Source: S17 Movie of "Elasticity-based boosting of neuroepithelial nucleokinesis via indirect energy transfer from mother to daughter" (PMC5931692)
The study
The authors use live imaging, mechanical and drug perturbations, and computer simulation to study how progenitor cells in the wall of the embryonic mouse cerebral cortex (about embryonic day 13) move their nuclei and cell bodies along the apicobasal axis during the cell cycle. The cells divide at the apical surface.

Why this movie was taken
It follows one representative pair of newborn sister daughter cells in cultured cerebral wall, sparsely labelled by in utero electroporation; no drug is mentioned. Green is LynN-EGFP (plasma membrane); magenta is H2B-RFP (nucleus/chromosomes). Left: 3D reconstruction seen from the side, from optical sections over 20 µm from the apical surface (0.5 µm steps); the apical side appears to be at the bottom (inferred, not labelled). Right, boxed: the horizontal section 5.0 µm from the apical surface. One frame every 2.5 min, clock 0 to 40 min. No scale bar is visible.

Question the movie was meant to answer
How do the shape of the daughter cells near the apical surface and the positions of their nuclei change over time?

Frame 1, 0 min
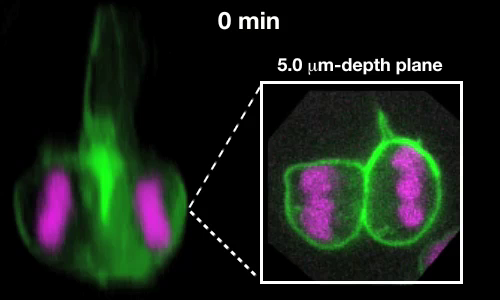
These are two newborn daughters of an apical progenitor in the embryonic cortical wall. Such progenitors normally span the wall, anchored by junctions at the apical surface and sending a thin process basally. During interkinetic nuclear migration, nuclei move to the apical surface for mitosis, then leave basally in G1, freeing that crowded surface for other dividing cells. The movie asks how the daughters' shape changes as their nuclei begin to leave. Their own actomyosin or microtubule motors could drive departure, as could the pressure of packed neighbours. Those neighbours are mostly unlabelled, so the dark surroundings are tissue rather than empty space, but one labelled cell with an H2B-RFP nucleus lies at the edge of the 5 µm view.

The pair is in late anaphase or telophase: H2B-RFP marks two compact, separated chromosome plates, not yet rounded interphase nuclei. The plates stand nearly upright on either side of the midline, so the division axis lies roughly parallel to the apical surface, which probably lets both daughters keep apical contact. LynN-EGFP shows membrane between the daughters at 5 µm depth, so the furrow has partitioned them there, though abscission cannot be judged. Both bodies are still broad and rounded from mitosis. Several membrane strands rise basally above the midline. One may be the inherited basal process, but others could belong to labelled neighbours, as could the short membrane spur joining the pair at 5 µm.

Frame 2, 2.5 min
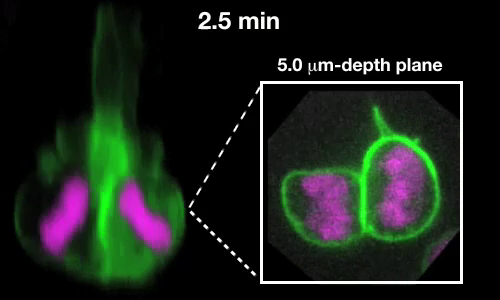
The daughters are finishing mitosis rather than migrating. Each H2B-RFP mass has tilted and bent, its basal end swinging toward the sister while its apical end stays near the outer side of the cell. Neither mass has moved basally. This reorientation probably reflects release from the disassembling spindle, with the cytoplasm and cortex relaxing as anaphase forces fade. Chromatin also looks broader at 5 µm and lies nearer the shared border; early decondensation may contribute, but a tilted plate cut obliquely would also look wider.

The bright LynN-EGFP border between the sisters now reaches farther toward the apical surface. That fits a furrow closing from basal to apical, as described in other work on these progenitors, although membrane brightness alone cannot show when it finishes. Both bodies remain broad near the apical surface, so mitotic rounding still largely sets their shape. The basally directed membrane above the midline persists, consistent with an inherited process, but its ownership remains unresolved.

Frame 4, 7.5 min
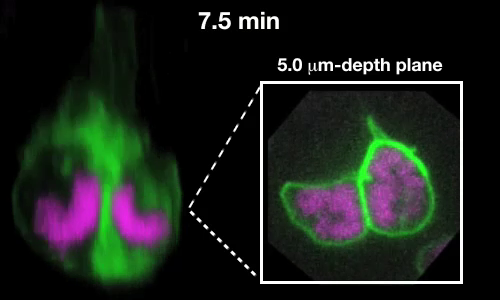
The daughters are leaving mitosis: their chromosome plates are turning into curved, broader G1 nuclei, and their cell bodies are losing mitotic roundness. Each H2B-RFP mass now folds into a cup, one arm along the sister border and the other spreading outward, so the earlier tilt looks like part of this bending. The hollow faces basally and outward, away from the sister. Telophase nuclei in other cells often reform concave toward the spindle pole, so the centrosome probably sits there; a brief LynN-EGFP patch beside the chromatin at 5 min may be internal membrane gathering at that site. At 5 µm the chromatin spreads and fills more of each cell, fitting decondensation plus the changed angle.

Both outlines there become angular and are already shrinking, by nearly a fifth since 2.5 min, and in side view the pair tapers apically while its basal shoulders broaden. Falling cortical tension or neighbours pressing in could explain this. Neither nucleus has clearly moved basally, so subapical slimming is preceding migration.

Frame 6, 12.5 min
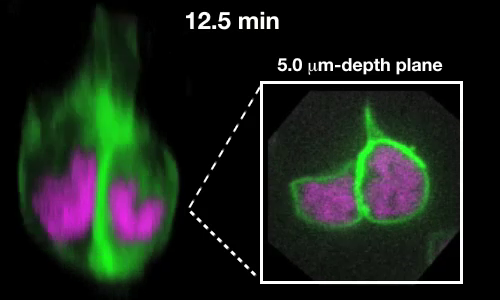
The daughters are now narrowing further near the apical surface while their volume shifts basally, and the first nuclear displacement may be starting. At 5 µm both LynN-EGFP outlines shrink, by about a quarter in one daughter and an eighth in its sister. I call the faster-shrinking one dimmer: the sisters' free outlines are nearly alike, but the other also has a very bright outer arc beside the membrane spur, where a labelled neighbour's process may abut it. In side view the pair becomes slimmer, its shoulders rise and membrane gathers around the midline above the nuclei. This fits redistribution rather than volume loss. Packed neighbours could be squeezing the softening cells, or the daughters could be contracting themselves; these images cannot separate the two.

The sisters are not synchronised. The dimmer daughter's nucleus fills in its cup and its basal tip climbs, with a smaller lift of its apical edge, so expansion explains part of the shift. Its sister's nucleus remains a sharp V, almost in place. At 5 µm the dark gaps in H2B-RFP fade in both, supporting continued decondensation into G1. The labelled neighbour at the view's edge has largely lost its H2B-RFP at this depth while its membrane profile persists, so another nucleus may be leaving, though it could also be passing out of view.

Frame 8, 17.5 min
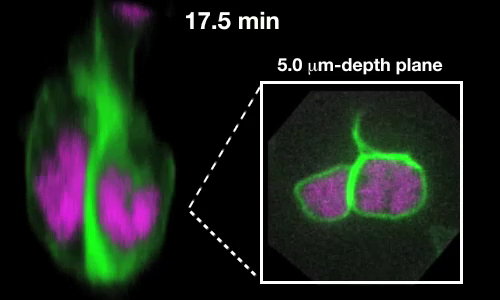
The daughters continue to slim, but their nuclei are still being reshaped more than carried away. In the dimmer daughter, the H2B-RFP mass narrows and its basal tip climbs while its apical edge stays put, so the nucleus is elongating along the apicobasal axis. The small apical lift noted earlier has not continued. Its sister's nucleus remains a V and grows both basally and slightly apically, which fits G1 expansion rather than departure; the dark cleft at 5 µm is probably the gap between its arms.

At that depth both LynN-EGFP outlines shrink again. The dimmer cell shortens away from its sister and the brighter one flattens, as would happen if lateral squeezing came from different directions, though contraction by the cells themselves remains possible.

A third labelled nucleus enters from the basal side, growing between successive frames. A thin LynN-EGFP strand runs apically from it beside the pair, where a strand already stood before the nucleus appeared, so part of the membrane above the pair is probably this neighbour's apical process. It may be a G2 cell moving down that process to divide, a reminder of the crowding there.

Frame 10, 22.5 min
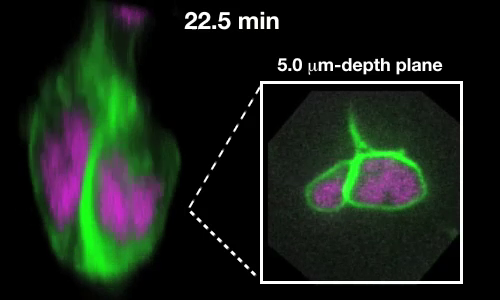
The dimmer daughter's nucleus now appears to be leaving: its basal tip climbs quickly and then slows, while its apical edge rises across the interval. Expansion or stretching alone would not lift both ends, so the elongation seen earlier has become net basal displacement. At 5 µm, its H2B-RFP profile shrinks faster than the LynN-EGFP outline, leaving a nucleus-free corner, as expected when the nucleus's tapered apical end withdraws through that plane. The cell narrows beneath it, and the shared border leans toward it. That fits squeezing, but self-contraction would look similar. The sister is not expanding into the space at this level, because its own outline also shrinks by about an eighth.

The brighter daughter lags. Its nucleus rises only slightly and its cleft is filling in, while its 5 µm outline flattens without losing width.

The third nucleus has barely advanced, so its approach toward the apical surface is less certain than I suggested. The labelled neighbour's profile at the edge of the 5 µm view has almost vanished, leaving more unlabelled tissue between it and the pair.

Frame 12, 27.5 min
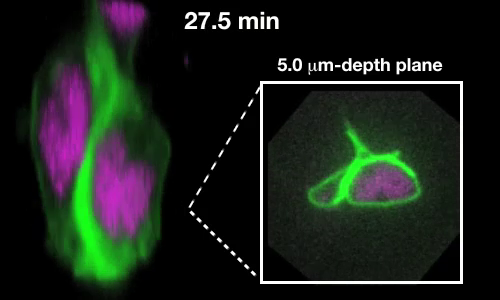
The dimmer daughter has committed to basal nuclear migration. Most of the movement comes after 25 min, when both ends of its nucleus rise in one rapid step of about 2 µm. The nucleus still tapers apically, and at 5 µm only a faint H2B-RFP trace remains inside a LynN-EGFP outline collapsed to a thin wedge. The cell therefore keeps a narrow apical process below the departing nucleus. A tapered tail fits squeezing from below, but also pulling from the basal side.

The shared border now curves like an S: the sister bulges beneath the rising nucleus, which occupies space higher up, so the two bodies are packed in a stagger. At 5 µm, however, the sister's own outline shrinks by about a fifth, so the space vacated there must be taken up mainly by surrounding, mostly unlabelled cells. The sister's nucleus mainly extends basally, its apical edge nearly fixed. Its smaller H2B-RFP profile at 5 µm leaves a clear rim, perhaps the start of withdrawal.

The third nucleus has advanced apically again, reviving the approaching-neighbour reading; its opposite movement argues against tissue drift causing the daughter's rise.

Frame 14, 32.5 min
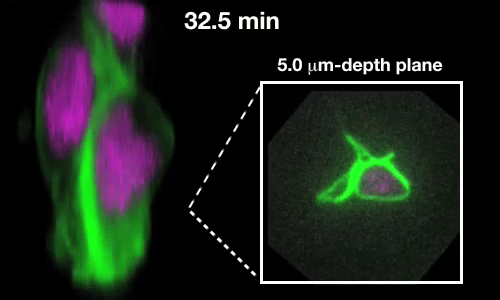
The brighter daughter has now begun basal migration too, about 5 to 10 min behind its sister. Both ends of its nucleus rise in each step, so growth alone no longer explains the shift. Its cleft fills in and the nucleus becomes a wedge tapering apically. At 5 µm, H2B-RFP shrinks to a small central patch as the LynN-EGFP outline contracts steadily, losing about two fifths of its area, while the cell slims below its nucleus and keeps a basal shoulder.

The dimmer daughter's nucleus continues upward. Its apical tail retracts fastest before 30 min, outpacing the basal tip, so the nucleus shortens into an oval, as if relaxing after passing a constriction. Its wedge at 5 µm is now a nucleus-free sliver.

With both outlines shrinking, mostly unlabelled neighbours continue to move into the vacated space. That fits lateral squeezing, though self-contraction followed by passive filling remains possible. In other work on this tissue, sisters usually leave one after the other, and the one inheriting the basal process moves more directionally (PMC4309187); inheritance cannot be assigned here. The third nucleus advances apically again after 30 min.

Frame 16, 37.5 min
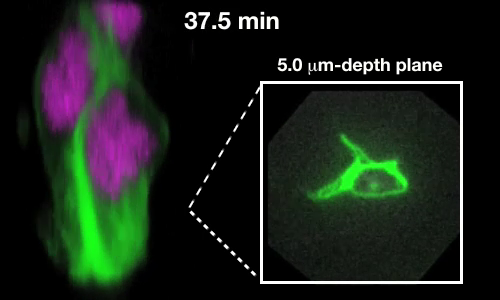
Both daughters are now in basal nuclear migration and the 5 µm level is cleared of chromatin, so what remains there is apical process. The brighter daughter's nucleus rises at both ends, more after 35 min, when its H2B-RFP patch also disappears at 5 µm. Its LynN-EGFP outline there flattens but keeps most of its width, so the nucleus has left before the process narrows fully. Squeezing need not pinch tightly at this level; pressure nearer the surface, or pulling from the basal side, could still move the nucleus. A faint LynN-EGFP spot appears inside the vacated profile, possibly Golgi or endosomal membrane in the apical process.

The dimmer daughter's nucleus keeps climbing, its apical end faster than its basal tip, so it continues to shorten. Its sliver at 5 µm closes almost to a double membrane and lengthens away from the sister. It could be flattening between neighbours, or actively extending: elsewhere in this study, apical processes put out similar lamella-like sheets only within about 5 µm of the surface. The third nucleus has largely paused.

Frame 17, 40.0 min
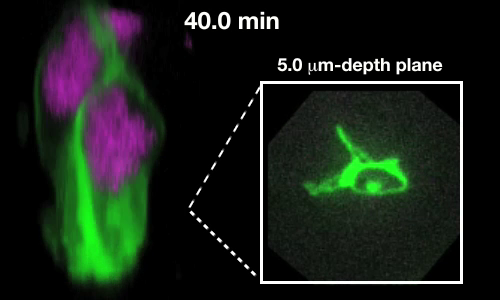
The dimmer daughter's nucleus continues basally, its apical end again rising more than its tip. In the brighter daughter, mainly the apical taper retracts while the basal tip barely moves, so this nucleus is now shortening as its sister's did earlier. LynN-EGFP membrane still reaches the apical side beneath both nuclei, so the cells leave apical processes behind rather than detaching.

The internal LynN-EGFP spot brightens sharply at 5 µm and matches a new patch below the brighter daughter's nucleus in side view. Internal membrane may be spreading basally as the nucleus vacates the process: in mouse apical progenitors the Golgi stays in the apical process, away from the centrosome, and extends again during G1 (PMC4754753). Endosomal membrane is also possible. That process hardly narrows, while the dimmer daughter's sliver and the spur of unclear ownership remain as thin sheets between mostly unlabelled neighbours, resembling the lamella-like protrusions of other apical processes at this depth.

The third nucleus stays paused: its apical edge holds, and the signal lost from its basal part lies at the limit of the imaged depth. Overall, apical slimming began before nuclear departure and the sisters left in sequence, consistent with crowding-driven squeezing, but intrinsic contraction or basal pulling is not excluded.

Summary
Apical progenitors divide at the ventricular surface, then return their nuclei basally, freeing room there for other divisions. Here one progenitor's daughters finish mitosis (0–2.5 min) as broad, rounded cells with separated H2B-RFP plates. By 7.5 min the chromatin has folded into cups and begun spreading into G1 nuclei, and the cell outlines are losing their roundness and already shrinking at 5 µm. Through about 17.5 min both cells slim apically while their volume shifts basally, yet the nuclei are mostly reshaped in place. The dimmer-membraned daughter's nucleus then leaves, first clearly by 22.5 min and fastest after 25 min (about 2 µm in one 2.5 min step); its sister's follows at about 30–32.5 min. Both nuclei taper apically as they depart, then shorten. By 37.5 min neither remains at 5 µm depth, but LynN-EGFP membrane still reaches the apical side, so the cells keep apical processes. Mostly unlabelled neighbours take the vacated space, since both sisters' outlines shrink together. A third labelled nucleus meanwhile moves apically at the basal limit of the view, then pauses. This order fits squeezing by crowded neighbours, but contraction by the daughters or basal pulling could also contribute.

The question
The movie answers the descriptive question clearly for this pair. The daughters change from broad, rounded cells (0 min) to apically slender ones (32.5–40 min), and their 5 µm LynN-EGFP outlines shrink unequally: the dimmer daughter's to a sliver, its sister's to a flatter profile that keeps about three quarters of its width. Slimming is under way by 7.5 min, before sustained nuclear displacement. The apical ends of the nuclei stay low through 17.5 min, then rise in sequence (22.5, 27.5, 32.5 min) and have cleared the 5 µm plane by 37.5 min. The cause is only partly addressed: most neighbours are unlabelled, forces are unmeasured, and one unperturbed pair cannot show whether slimming drives the nuclei. A companion movie from the same study is more direct: after laser ablation of the tissue ringing a newborn pair, both daughters still fill the 5 µm level 75–80 min later, whereas a control pair's profiles have largely shrunk away by about 40 min. The surroundings therefore matter, though ablation could also harm the daughters.

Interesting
1. The sisters depart 5–10 min apart, and the first to leave also slims more at 5 µm. The delay is clear here, and sequential departure is usual in this tissue, where the daughter inheriting the basal process moves its nucleus more directionally (PMC4309187). Whether that holds here is unknown, because the strands above the pair partly belong to a labelled neighbour. Tracing basal processes to the pial side in pairs with neighbours labelled would separate inheritance from unequal local crowding.

2. Each nucleus tapers apically while leaving, then shortens toward an oval, perhaps recovering after a constriction. The shape change is fairly certain; the recoil reading is tentative, since continuing G1 remodelling could contribute. Altering lamin levels, or laser-cutting only the basal side of the nucleus to complement the cuts made around a pair, could separate nuclear stiffness, squeezing and pulling.

3. An internal LynN-EGFP spot appears in the brighter daughter's apical process at 37.5 min and brightens by 40 min, after the nucleus clears that plane. It could be Golgi, which in mouse apical progenitors lies in the apical process, away from the centrosome, and re-extends in G1 (PMC4754753). That study placed interphase Golgi more than 8 µm from the centrosome, however, so at 5 µm depth an endosomal pool is also plausible. The spot's presence is clear; its identity is a guess, and it may simply have moved into the plane. Golgi, Rab11 and centrosome markers imaged through the full depth would test this.

